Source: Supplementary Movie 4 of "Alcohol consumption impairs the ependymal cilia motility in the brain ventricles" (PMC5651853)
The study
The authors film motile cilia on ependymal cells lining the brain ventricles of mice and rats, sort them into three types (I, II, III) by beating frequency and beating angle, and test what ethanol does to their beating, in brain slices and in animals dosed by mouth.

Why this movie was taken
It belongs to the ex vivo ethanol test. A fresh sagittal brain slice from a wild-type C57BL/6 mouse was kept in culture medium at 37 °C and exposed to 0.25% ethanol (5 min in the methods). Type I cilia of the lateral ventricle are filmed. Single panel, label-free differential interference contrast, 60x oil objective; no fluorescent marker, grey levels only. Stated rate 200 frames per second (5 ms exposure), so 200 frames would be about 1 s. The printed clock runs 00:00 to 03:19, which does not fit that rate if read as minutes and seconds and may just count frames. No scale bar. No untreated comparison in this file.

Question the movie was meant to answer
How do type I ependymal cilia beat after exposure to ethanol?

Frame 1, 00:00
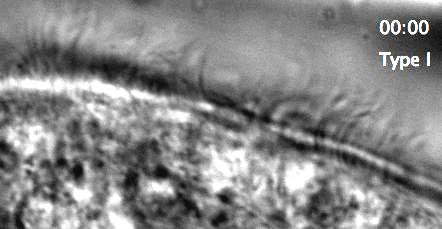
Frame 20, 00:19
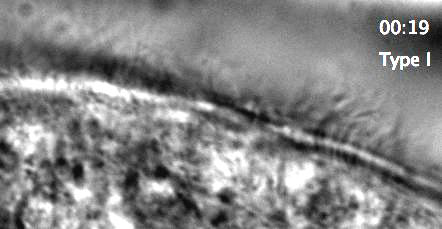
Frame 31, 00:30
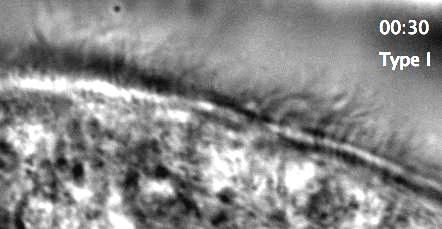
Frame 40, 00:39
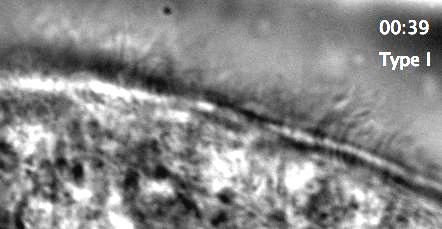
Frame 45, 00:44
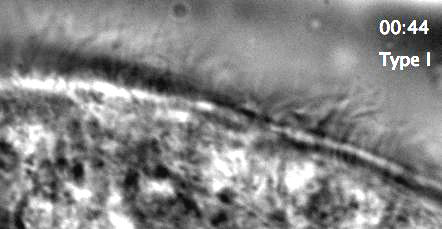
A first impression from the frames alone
The even-count fold may be a slow stroboscopic replay of one stroke. Seen: the gap cilia keep the same even/odd order for all 200 frames, but the even-count shape changes. It is a tall wide arch at frames 1 and 31, a low smooth arch close to the membrane around frames 91 to 103, stacked thin streaks around 117 to 143, and a small curl at 183. Established: an oscillator very close to half the sampling rate is seen at nearly the same two phases every cycle, and a small mismatch moves those phases slowly along the stroke. Inference: the 'loss of definition' in the notes may be this phase creep, giving a slow-motion view of the waveform, rather than variable or weakening strokes. Since the order never swaps, any mismatch would have to be very small (well under about 1 Hz at the stated rate). Such a lock to the camera is itself odd and needs explaining. A real fall in fold height within about 1 s, or a focus change, are the rivals; the static swept cilia nearby stay similarly sharp, which argues mildly against focus.

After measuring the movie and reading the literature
Cilia beating at half the camera's frame rate
One tuft of brain cilia in one movie beats almost exactly once every two frames, so every other frame shows nearly the same moment of the stroke and the folded shape slides slowly instead of jumping at random; whether this is a slow stroboscopic replay or a gradual real change in the stroke is not settled.

The cause of the slow shape change is not settled. The test that would settle it, filming the same patch faster, cannot be run here, and the one I could run, opposite movement of the even frames, did not support the replay: their fold has no clear track.

What is seen concerns one tuft in one movie. Cilia in the gap alternate between an upright bundle and a folded arch. Frames keep their odd/even order in 199 of 199 testable cases, against chance in static tissue, and the strongest signal, 99.5-100 Hz by the stated clock, sits in this patch. None of five other movies shows it.

The folded shape changes much as the reader said. The arch stays near 24-27 pixels for about 60 frames, sinks to about 12 by frames 121-140, then is weak and no longer falls (images). Random jumps, the proposed refutation, are not what is found: same-parity frames follow a smoother path than shuffled ones, even within blocks of five (z about -12). About half the variance is still jitter and noise. Sharpness is constant and drift is half a pixel, so focus is unlikely.

Is it a slow replay? I put it at about even. A beat of nearly two frames must give this kind of view, and small timing changes must move the sampled phase. The contrast strengthens while the fold sinks, unlike weakening strokes. Against it, no complete stroke is traced, the pattern needs more than the two components of simple creep, and contrast drops later. A real, gradual change in the stroke remains about one in three.

The apparent lock needs no special cause. Neighbouring patches peak at 49, 69 and 93 Hz; one lies near the limit, and jitter of 2-3% per beat would usually hold order this long.

For the source paper the useful point is narrow. Beats were counted by eye, and time taken as exposure times frames. By that clock this patch is above every type I control point, although ethanol cilia are plotted near 40 Hz; the left tuft is at 49 Hz. Published ependymal means near 35 Hz at 37 °C suggest the true frame rate was lower, but that is inference and my blur test was inconclusive. Fig 1a's Type I image also appears, by eye, to be frame 1 of this movie.

Undersampling of ependymal cilia is known. This is a further example, not new biology.

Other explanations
1. Slow real change of the stroke (fold getting lower within about 100 beats), 0.35, possibly together with phase drift. For: steady descent, later fading, more than two components, no clear even-frame track. Against: contrast strengthens while the fold descends; even-frame averages also change.
2. A neighbouring 93 Hz group mixing into the gap, 0.1 as main cause. For: a 93 Hz component overlaps the same place. Against: it predicts change at about 7 Hz, not a fall over 80 frames.
3. Focus or stage drift, 0.04. Against: flat sharpness, 0.5 px drift against an 11-14 px change.
4. Lamp flicker, interlacing or file artefact, 0.01. Against: alternation is local, none in the lumen (0.33 against noise 0.34), no duplicate frames. 
5. Separate question: the stated 200 fps may be wrong (about 0.6, inference). Time is derived as exposure x frame count, with 5-10 ms exposure; 100 Hz is far above published rates; a full half-cycle exposure should smear the crisp arches. Against: my only direct test, debris blur, was inconclusive and on its two tracks showed elongation, not short exposure. The aliasing argument holds at any rate.

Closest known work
Nearest: PMC9178357 (opened): mouse airway and ependymal cilia filmed at >600 fps and down-sampled; ependyma 34.2 Hz at 37 °C, CBF range 4-52 Hz; 3-4 samples per beat needed. Same: undersampling in ependyma. Differs: tests accuracy of mean rate; no slow replay of one tuft in the passages read. What is left as new is only this one example at the half-rate point.
PMC3555703 (opened): rat ependyma, 400 fps with 1/2000 s shutter, 36.4 Hz at 37 °C; low rates from the photodiode method blamed on 25 fps video. 
PMC3626944 (opened): no significant ethanol effect on rat ependymal beat frequency; bears on the source claim only.
PMC6945116 (opened): commentary questioning controls and tissue decline; no aliasing in the passages read.
PMC7720908 (search abstract only): temporal aliasing in microscopy and its mitigation.

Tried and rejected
A fixed odd/even template gave 8 of 200 wrong signs: one was frame 80; the other seven vanished with a local template. First straightened kymograph followed the wrong bright band and was discarded; redone in checks. Debris blur as a test of exposure: two short tracks, both elongated more than full exposure predicts, inconclusive; tracking one clear particle failed. Second harmonic of the left tuft (49.25 and 98.5 Hz) as source of the gap signal: rejected, since the gap peaks at 99.5-100 Hz with no 50 Hz power. Odd/even similarity of slow change: not diagnostic, tissue scores higher. Position of the dark bundle by parity: no clear trend.

